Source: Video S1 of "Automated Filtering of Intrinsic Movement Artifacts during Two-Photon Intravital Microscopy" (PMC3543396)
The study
The authors image nervous tissues in living, isoflurane-anaesthetised, restrained mice with a two-photon microscope, and develop an ImageJ macro for processing the resulting time-lapse videos.

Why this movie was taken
It shows unprocessed recordings from three preparations, side by side: spinal cord (left; vertebrae clamped, laminectomy), myenteric plexus of the intestine (middle; exposed ileum held under a steel washer) and sciatic nerve (right; leg held stretched). The mice are Thy1-eCFP x CX3CR1-eGFP. Blue is eCFP, which labels axons; green is eGFP from the CX3CR1 reporter (microglia in the central nervous system); red is Texas Red-dextran injected into the blood to label vessels. Captions printed under the panels give the authors' own reading. Frame rate and scale of these clips are not given (the paper used 2.5 to 15 frames per second overall), and there is no clock. Whether the nerve was injured is not stated. Many frames of the file are repeats.

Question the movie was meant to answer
How stable is the image over time in each of the three tissues, and how do any changes differ between them?

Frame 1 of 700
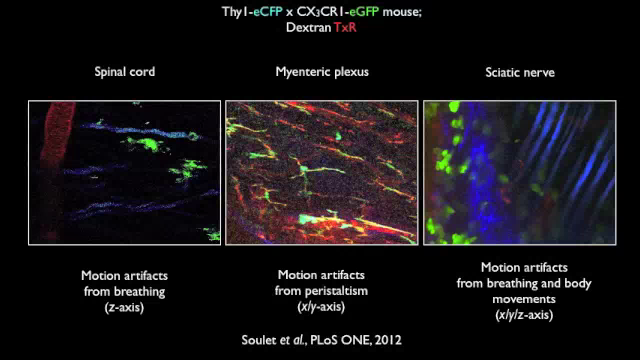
Three innervated tissues in living, anaesthetised mice are being tested for how far the body's own movements displace them. Breathing lifts the trunk, intestinal muscle contracts under enteric nerve control, and limb tissue is pulled by breathing and body movement. The captions attribute depth motion to the cord, in-plane motion to the gut and motion in all three axes to the nerve; one frame cannot test that.

In the spinal cord, eCFP axons run roughly parallel toward a dextran-filled vessel, and CX3CR1-eGFP microglia lie between them, with irregular, short-branched outlines that suggest ramified surveying cells. The vessel's sharp margin suggests that plasma dextran is largely retained.

In the gut wall, slender, branched eGFP cells lie mostly along one shared axis. They are probably muscularis macrophages, since CX3CR1 marks such cells in other work, aligned with muscle or plexus. Dextran streaks follow the same axis and partly overlap them, which could mean adjacent capillaries or dextran uptake.

In the sciatic nerve, straight parallel eCFP axons fit a nerve held stretched. Rounded eGFP cells, probably macrophages or monocytes, cluster beside a diffuse band that may be collagen second-harmonic signal rather than axons. Their rounding alone does not establish injury.

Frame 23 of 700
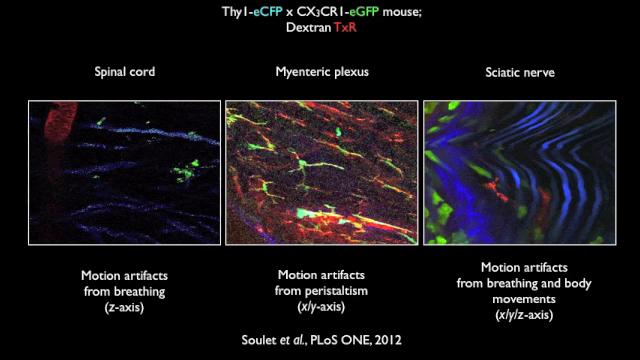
The spinal cord moves through the optical section and comes back, probably on one breath. Its eCFP axons fade and almost vanish, then return, while the vessel breaks up within a single scan and microglia drop out and reappear. Whole cells could not change that way so quickly, so the depth is changing, as the caption says. The axons come back with one microglial cell mostly missing, so the cord settles at a slightly different level.

The sciatic nerve first drifts slightly, with fewer bright eGFP cells and sharper dextran, which suggests depth motion, then lurches. Axons, eGFP cells and the putative collagen band all bend at the same scan level, so the nerve probably swung sideways and back while the laser scanned line by line, rather than axons buckling. The eGFP cells' new elongation is therefore shear, not cell migration. A gasp or limb twitch could drive it.

The gut wall also moves. Its outer eGFP cells shift across their shared axis by about 7% of the field height, bringing a tissue border into view, while cells farther in hardly move; then they begin to ease back. That uneven shift fits local muscle contraction or passive tugging.

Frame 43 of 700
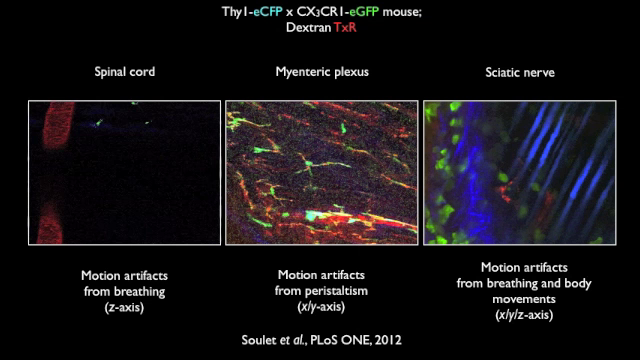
The sciatic nerve makes the same excursion again and recovers, which favours a repeated driver such as breathing over the single gasp or twitch I suggested, although two swings do not prove a rhythm. The eCFP axons run straight for most of the interval, bend together once, then straighten. The eGFP cells stretch and round up with them, supporting shear and elastic recoil. The bend now starts earlier in the scan, as expected if the movement follows the animal rather than the laser.

The spinal cord first keeps its axons in view while a second microglial cell brightens beside the main one, probably through slow depth drift rather than process growth. It then leaves the focal plane: axons and microglia all but vanish, and the dextran-filled vessel is lost mid-scan but returns lower down. The vessel probably tolerates more displacement because it is thicker.

The gut sheet starts sliding along its cells' shared axis, by about 4% of the field width, without a travelling wave. Two small eGFP cells in turn step toward the brightest cell while its neighbours keep their spacing, so these probably move themselves, perhaps as monocytes in a vessel.

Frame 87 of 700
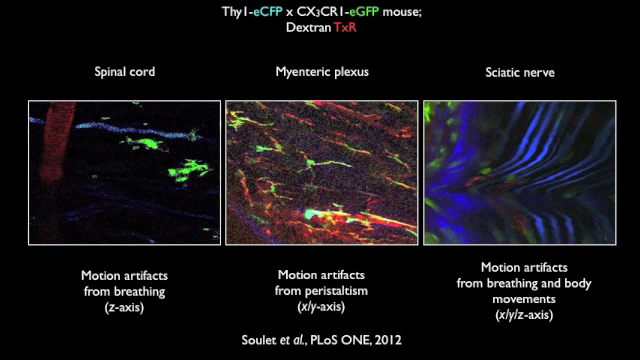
The sciatic nerve keeps being pulled aside and released, three more times at nearly even spacing, which makes breathing the likelier driver, although without a clock I cannot match it to a respiratory rate. Between bends, its eCFP axons, rounded eGFP cells and dextran-labelled structures return to almost the same places, so the stretched nerve recoils elastically without obvious slip. The current scan catches the outward bend and, lower down, axons curving back, so much of the swing fits within one scan. The bend falls at different scan levels because breathing and scanning are not synchronised.

The spinal cord returns from its near-total loss with the upper eCFP axon bright. Over later scans that axon fades while both microglia fill out and the edge cell and lower vessel come in. A second lift, near frame 75, removes nearly all but part of the vessel, and the axon again returns. This repeat fits breathing.

The outer gut cells make another small shift across their axis and partly ease back. One small elongated eGFP cell, in place since the start, moves to the field's edge within a few images and is gone while its neighbours stay put. It probably detached and left, perhaps in blood.

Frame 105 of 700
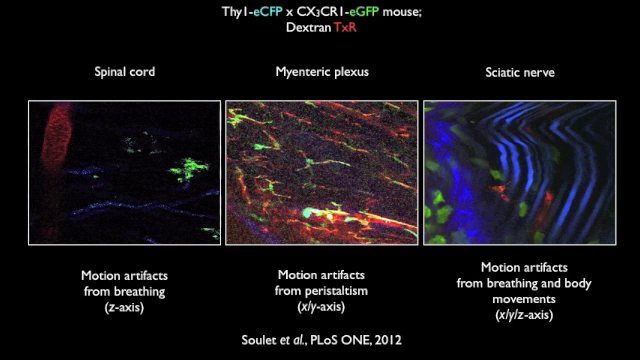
The spinal cord holds one level for most of this interval, then leaves the focal plane and comes back at a different depth, as a breath lifting the trunk would do. Its upper eCFP axon and both main microglia stay in view, then virtually everything but parts of the vessel vanishes. On return the upper axon is missing, its neighbouring microglial cell is reduced to specks, and the lower axons are clearer. These are probably different optical slices of unchanged cells.

The vessel's lower segment repeatedly fades at about the same level, yet brightens when axons disappear. A vessel sloping through the optical section explains this better than a cord moving mid-scan.

The sciatic nerve rests straight, then swings and recoils within one scan. Its lower eGFP cells and dextran-labelled structures are already back in place, again supporting elastic return.

The gut network stays essentially still, so no peristaltic contraction is evident.

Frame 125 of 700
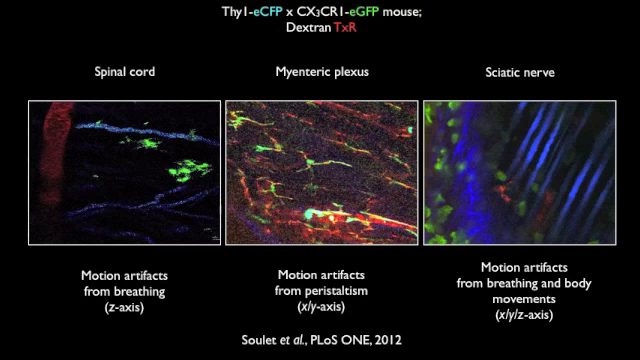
The sciatic nerve settles after its last swing, is pulled once more near frame 123, and is straight again almost at once. In that scan all eCFP axons bend toward the putative collagen band and curve back, and the eGFP cells beside the band are sheared; afterwards they regain compact outlines, as shear rather than real shape change would allow. The pulls so far have come at nearly even spacing, which strengthens breathing as the driver.

The spinal cord returns to a depth containing the upper eCFP axon, then shifts through nearby levels. At first the upper microglial cell is bright and the lower one reduced; later the lower cell fills out while the upper shrinks. The two cells probably sit at slightly different depths. The vessel's lower segment reappears meanwhile, which supports the sloping-vessel reading. Two lower axons now appear to join, either at a branch or where they cross.

The gut network again shows no clear contraction. One small bright cell appears at its edge among unmoved neighbours, perhaps through a depth change or as a passing blood monocyte.

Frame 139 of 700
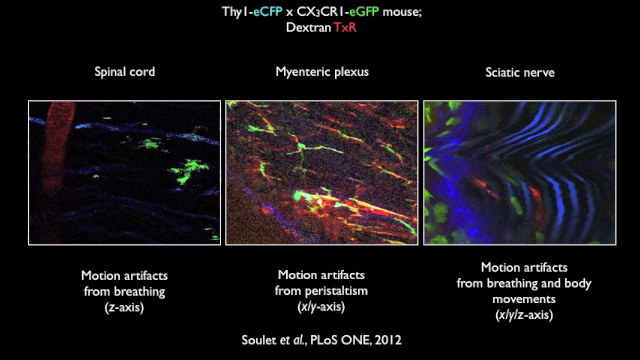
The gut wall now makes its largest movement so far, and it deforms. Its eGFP cells and dextran streaks all jump across their shared axis, but those nearest the tissue border travel about 16% of the field height, roughly twice as far as those farthest in. Then the outer cells begin to come back. Such uneven movement fits muscle contracting near the border and relaxing better than rigid slipping under the washer, but passive tugging is possible and no travelling wave is visible.

The small bright cell moves inward from the edge, appears far across the field, then is gone. If it is one cell, it is probably a monocyte carried in blood, which makes my depth-change alternative unlikely.

The spinal cord again loses almost everything as it leaves the focal plane. On return, the upper microglial cell is full, then nearly absent, then partly back, while an axon segment appears beyond the vessel: different depths of unchanged tissue.

The sciatic nerve's rest ends in another swing. Axons bend together and eGFP cells stretch toward the collagen-like band, as in earlier shear.

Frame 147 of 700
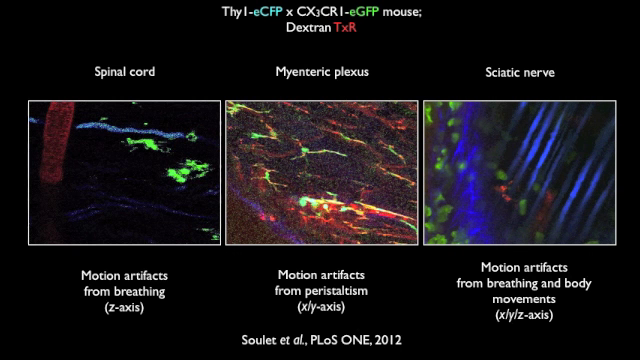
The gut wall now recoils. Its eGFP cells and dextran streaks move back across their shared axis, the outer ones by about half of their earlier jump and the inner ones only slightly, so the spacing narrowed by the jump opens again. This partial return over several images fits muscle relaxing or elastic tissue springing back after a tug; a sheet slipping rigidly under the washer would not return this way. No contraction wave is visible.

The sciatic nerve recoils completely from its swing. Its eCFP axons are straight and parallel again, the eGFP cells round up, and the dextran-labelled structures regain their compact outlines, then all stay put. Such fast recovery without residual displacement again fits an elastic, stretched nerve at rest between pulls, probably between breaths.

The spinal cord moves more gently, through nearby depths rather than out of focus. The upper eCFP axon fills from patchy to continuous while its far segment fades beside a small eGFP profile that sharpens; the axon probably slopes through the optical section. Both main microglia fill out together, so the section now cuts more of each. Process growth is unlikely, because axon and microglia change in step.

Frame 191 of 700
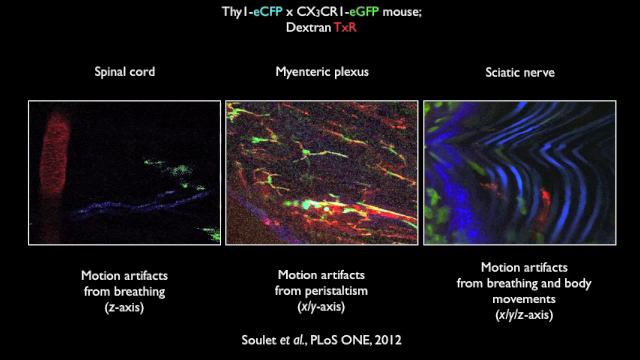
The sciatic nerve is pulled aside three times, near frames 157, 173 and 191, and lies straight between pulls with its eGFP cells in place. Each time the axons bend sharply toward the collagen-like band and curve back within the same scan, at a different scan level. Such even spacing fits breathing. In the last pull one dextran-labelled structure brightens and sharpens, which hints at some depth motion.

The spinal cord leaves its usual level twice, with a return between. The first time, axons nearly vanish but the lower microglial cell becomes compact and bright, probably because the section cuts its cell body rather than its processes. The second time, that cell is reduced to fragments while two lower axons brighten and appear to meet. These are probably different depths of unchanged cells.

The outer gut cells keep easing back by a few percent of the field height, then hold. Small eGFP cells twice approach the brightest cell from its outer side, along the path of earlier ones, while neighbours stay fixed. Cells moving in one vessel would do this; a depth shift would not.

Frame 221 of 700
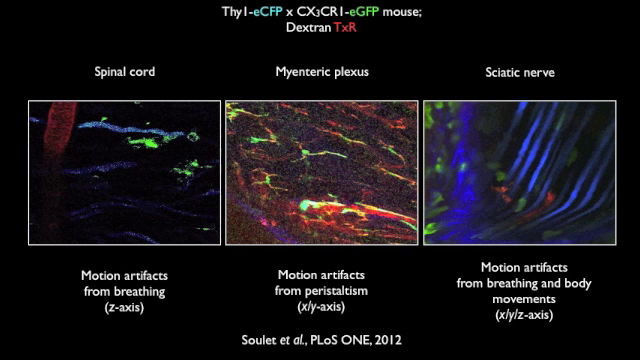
The sciatic nerve recovers from its large swing and is then pulled twice more, with straight axons between pulls. The first pull starts at the very end of one scan and fills the top of the next, where all axons bend and curve back. The second has just begun as a scan ends, sweeping eCFP axons, the lower eGFP cells and the dextran-labelled structure toward the collagen-like band. This steady repetition strengthens the case for breathing, though the rate remains unknown.

The spinal cord returns to the upper axon, then slips through nearby depths: that axon fades while both microglia stay full or fill out, so axon and cell bodies probably lie at different levels. It then loses everything except the two ends of the vessel. A middle gap fits a lift and return within one scan better than vessel slope alone, so both probably contribute. The cord comes back with the upper axon bright, more lower axons visible and the lower microglial cell fragmented.

The gut network holds position. A small eGFP profile that had stayed beside the brightest cell since about frame 95 is gone after frame 195, perhaps a blood cell that had arrested and then left; no peristalsis is visible.

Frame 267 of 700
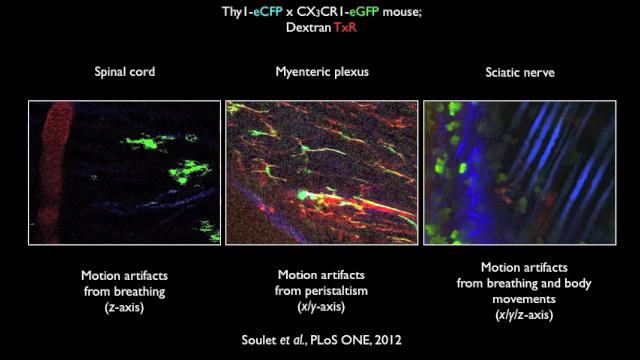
The gut wall begins another uneven jump. It barely moves at first, then late in the interval the outer eGFP cells and the brightest cell shift across their shared axis by up to 7% of the field height, while cells farther in hardly move, so the spacing narrows. This repeats the earlier large movement, so local muscle contraction is more likely than rigid slipping under the washer, though passive compression is possible. No travelling wave is visible. Before that, another small eGFP cell steps toward the brightest cell along the usual path.

The sciatic nerve recoils, then is pulled twice more, near frames 239 and 255, again with straight axons between. Meanwhile several eGFP cells beside the collagen-like band gradually brighten and sharpen, as the dextran-labelled structures blur. This suggests slow depth drift, separate from the fast swings; synchronised reporter induction is unlikely.

In the spinal cord, a lift near frame 243 removes all but part of the vessel. The upper eCFP axon then returns fully and fades, while both microglia fill out and the edge cell strengthens. This fits repeated depth shifts with breathing, rather than process growth.

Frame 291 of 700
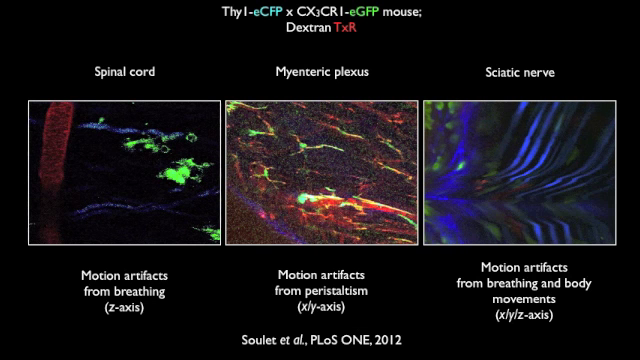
The sciatic nerve is pulled aside and recoils, rests, then is pulled again, probably by breathing. Each time its eCFP axons, eGFP cells and collagen-like band bend together toward the band's side and at least partly return within one scan. After the first pull the axons are straight, but eGFP cells beside the band are dimmer and the dextran-labelled structures sharper, reversing the slow change I described last. This supports depth drift, with the pull resetting the level, over altered reporter expression.

The spinal cord leaves focus and begins to return within one scan, since only the lower vessel and an edge microglial cell reappear. The upper axon returns slightly later, then gradually fades while both microglia fill out. A similar sequence followed an earlier excursion, so the cord probably settles slowly through its layers after each breath.

The gut wall completes its jump across the cells' shared axis. The outer cells travel about 11% of the field height in all, then recoil by about half, while cells farther in move less and stay displaced. That asymmetry again fits local contraction and relaxation, with some lasting slip. A small bright cell enters at its edge, moves inward, lingers and is gone, perhaps a monocyte slowed against a vessel wall.

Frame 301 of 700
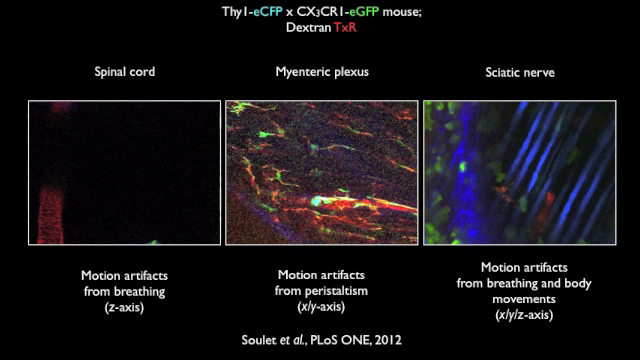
The spinal cord settles slowly through nearby depths, then is thrown out of the focal plane, again probably by a breath. Its upper eCFP axon fades and the microglial cell beside it breaks into fragments while the lower axons hold. The next scan then loses both axons and both main microglia. The vessel's lower segment is now bright where it had been dim, and a different eGFP profile appears at the edge. The returning cord is therefore probably still passing through another level, where a sloping vessel and another cell come into section.

The gut sheet slides along the shared axis of its eGFP cells and dextran streaks, by about 6% of the field width within a few images, with spacing nearly kept. It made a similar slide once before, near frame 43. Muscle shortening along that axis or passive sliding could do this. The branched cell dims as it moves, suggesting slight depth motion too. A small bright cell appears briefly below the brightest one.

The sciatic nerve recoils quickly: its axons are slightly curved at first, then straight and still, consistent with rest between pulls.

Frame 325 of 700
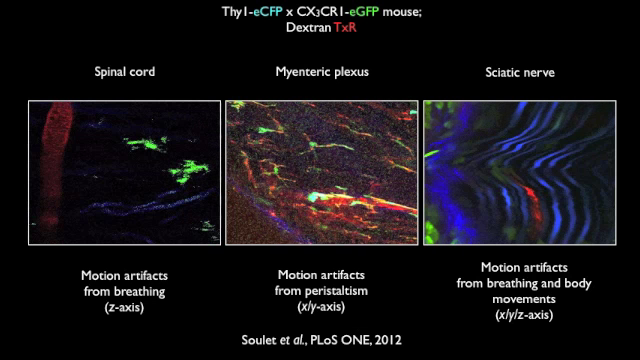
The sciatic nerve is pulled aside twice, with full recoil and rest between, again probably by breathing. The first pull starts late in one scan and the nerve is still returning at the top of a later one. The second fits within a scan: eCFP axons bend toward the collagen-like band and curve back, while an eGFP cell is sheared into a streak. The dextran-labelled structure brightens and sharpens, as in earlier swings, so the pull probably shifts depth as well.

The spinal cord repeats its settling sequence. Lower axons and microglial fragments return first, then the upper eCFP axon, which gradually fades as both microglia fill out. The cord then moves to a level resembling its first return, without the upper axon, which supports repeated passage through the same layers.

The outer gut cells shift again across their shared axis, by about 5% of the field height, then start back, while inner cells move little: a smaller repeat of the local deformation, without a visible wave. One small eGFP cell steps up to the brightest cell over three images and seems to merge with it. Others appear briefly elsewhere among fixed neighbours. They are probably several circulating monocytes.

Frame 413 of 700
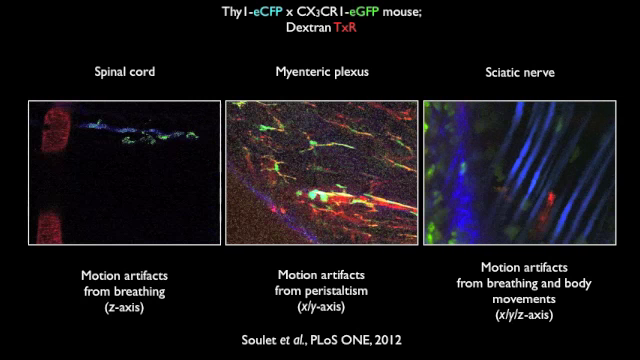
The spinal cord is lifted through focus four times, near frames 329, 357, 383 and 413, probably by breaths. Each time axons and most microglia vanish while part of the vessel stays. Several lifts begin mid-scan, leaving the top of the image normal and cutting off the vessel below; in the last two the vessel is cut into two ends and fragments of the upper microglial cell remain, with the upper axon too in the last. After each, the upper axon returns and microglia fill out. The repeated vessel gap strengthens the lift-and-return reading over vessel slope alone.

The sciatic nerve is pulled five times at nearly even spacing, straightening fully between pulls. Near frame 400 an eGFP cell by the collagen-like band sharpens while others hold, again suggesting slow depth drift.

The gut sheet stays nearly still, then its outer cells start another small shift across their axis. One small eGFP cell steps toward the brightest cell over four images, by roughly its own diameter each time, before the two seem to merge. A focus change would not carry it along a path among fixed neighbours, so a moving blood cell is likelier. Another small profile settles beside the brightest cell near the end.

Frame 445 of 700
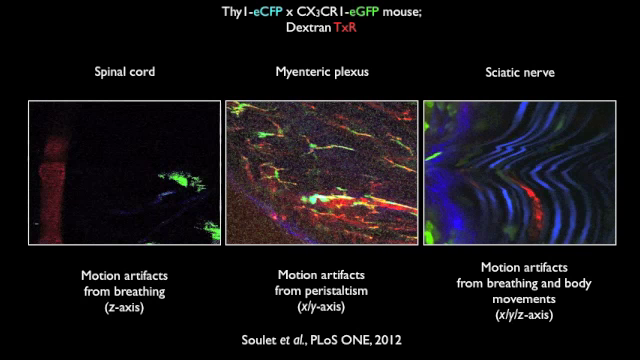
The sciatic nerve rests, is pulled once as a scan ends, recoils and is soon pulled again, probably by breathing. In the first pull only the lowest axons bend and the next visible scan shows the upper axons still returning, before all straighten. The second pull and most of its recoil fall within one scan: axons turn sharply toward the collagen-like band and curve back, and an eGFP cell is sheared into a streak. A dextran-labelled structure lengthens and brightens, which again suggests added depth motion.

The spinal cord repeats its settling sequence: lower axons and the lower microglial cell return first, then the upper axon fills in and fades while both microglia stay visible. The next lift removes that axon and its neighbouring cell, but the lower microglial cell stays bright and another appears at the edge, as after an earlier lift. The same layers probably re-enter focus.

The gut's outer cells finish their small shift across the shared axis at once and then ease back almost completely, while inner cells hardly move, as after the earlier local deformations. Small eGFP cells again step toward the brightest cell along the same path, so a succession of blood monocytes in one vessel is likely.

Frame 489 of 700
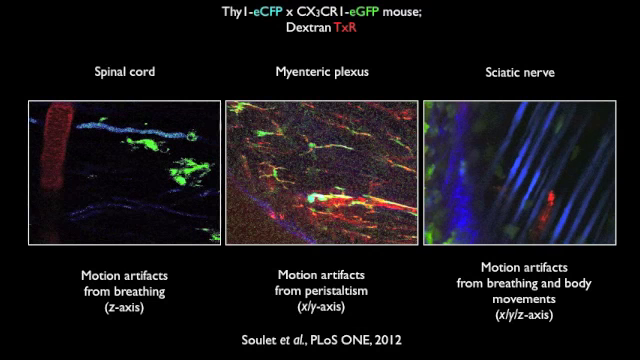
The sciatic nerve is pulled aside twice more and springs back fully each time, probably with breaths. Its eCFP axons bend toward the collagen-like band and curve back within one scan, at nearly the same scan level in both pulls. Between pulls the axons lie straight, and the dextran-labelled structure and a small bright profile in the band return to nearly the same places. The pulls keep the near-even spacing seen since the start, about five images apart, as a breathing rhythm would.

The spinal cord returns from its lift with the upper axon complete, then sinks or rises slowly: that axon breaks up as the lower axons brighten. The next excursion removes most axons and the vessel's top but leaves the lower microglial cell compact and bright, probably a section through its cell body. On return, the upper axon first extends past the vessel, then fills in while that microglial cell broadens. Such rapid reversal argues against process growth.

The gut image stops changing near frame 455, even in its fine grain, so it is probably a held last image; its stillness from here says nothing about muscle activity.

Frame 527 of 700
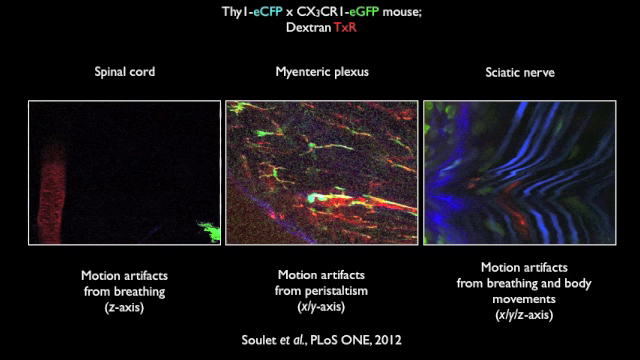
Three more pulls reach the sciatic nerve, again at nearly even spacing, as throughout the recording, which strongly supports a breathing rhythm although there is no respiratory trace. The second pull starts as one scan ends, and the axons are still returning at the top of a later one. The recoil has two phases: eCFP axons snap back most of the way from the collagen-like band, then ease into line, as a viscoelastic, connective-tissue-sheathed nerve would. After the first pull, a dextran-labelled structure blurs while a small eGFP profile in the band brightens. Both then reverse, so depth shifts too.

The spinal cord is lifted twice, probably by breaths. The first lift begins mid-scan, sparing the upper axon but cutting off the lower microglial cell and axons. The cord then settles as before: the upper axon returns and fades while both microglia end well filled. The second lift leaves little but the lower vessel and an edge microglial cell, again fitting a return through the same layers.

The gut image is still the held one, unchanged even in its grain, so it is not evidence of quiet muscle.

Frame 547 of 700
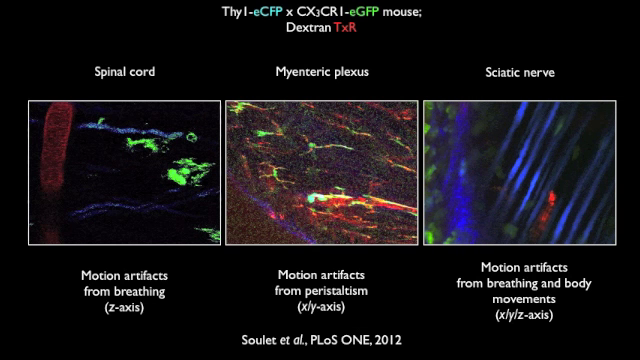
The spinal cord drops back from its lift quickly, then drifts slowly and steadily through its layers. It first returns with the upper eCFP axon running to the field's edge, several lower axons in view and the upper microglial cell reduced to specks. The axon's far end then fades and the lowest axon disappears, while both main microglia fill out and the vessel's sharp section extends. A small eGFP profile at the axon's end sharpens into a ring, perhaps a hollow-looking optical section or a curled process, since axon and microglia change together.

The edge microglial cell, bright during the lift, also gradually returns. The slow drift therefore probably heads toward the lifted level, so what I called settling may be creep back after the cord's rapid return overshoots.

The sciatic nerve recoils fully, its axons straight and its dextran-labelled structure compact. From about frame 537 its image no longer changes and the next expected pull does not appear, so it is probably now held, like the gut image; neither can be read as rest.

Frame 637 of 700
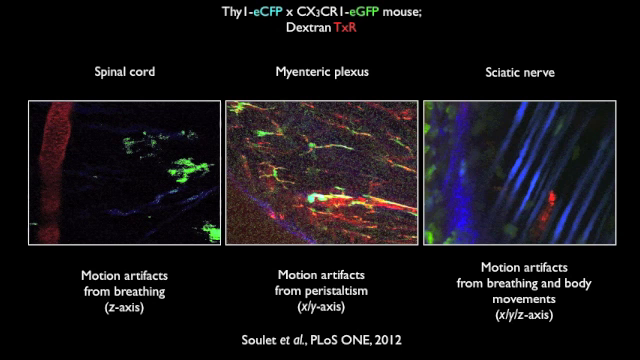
The spinal cord keeps passing through its layers, still probably driven by breathing, with three more lifts near frames 555, 585 and 615. In each, axons and microglia vanish and only parts of the vessel remain; then the lower microglial cell returns first, compact and bright, followed by axons. After the first and third lifts the upper eCFP axon returns running past the vessel, then fades as the edge microglial cell and the vessel's lower end come into section. After the second, several lower axons return first, then the upper axon and both microglia fill out. The cord ends close to the earlier edge-cell level, but with the upper microglial cell broken into specks. The near-even spacing of the lifts and the near-recurrence of whole combinations of axon, microglia and vessel again argue for moving slices of unchanged cells.

The sciatic nerve and gut images do not change at all, even in fine detail, as held last images would not. They carry no information about breathing or muscle here.

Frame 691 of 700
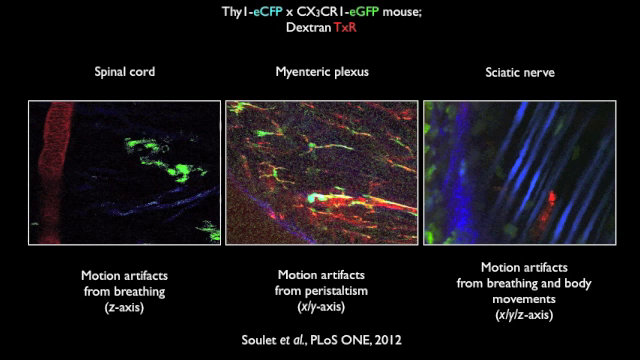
The spinal cord is still carried through its layers, probably by breathing, and no depth lasts. A lift cuts off the lower half of one scan: both main microglia remain bright above, but the vessel ends abruptly and the lower axons and edge cell are lost. The next scan keeps little but a vessel segment and the edge cell. The cord returns with the upper eCFP axon running to the field's edge, then that axon's far end fades while the main microglia fill out and the edge cell and lower vessel return. This repeat supports my idea of a fast return followed by slow creep toward the lifted level. Another lift, near frame 675, ends the creep and clears all but the lower vessel and edge cell. The axon then reappears beyond the vessel with the edge cell dim. Finally it vanishes again and the lower axons strengthen, so the same unchanged cells are being resliced.

The nerve and gut images remain held. While they ran, the cord mainly moved in depth, the gut deformed near its border, partly recoiled and drifted in plane without proven peristalsis, and the nerve swung sideways and recoiled, with some depth motion.

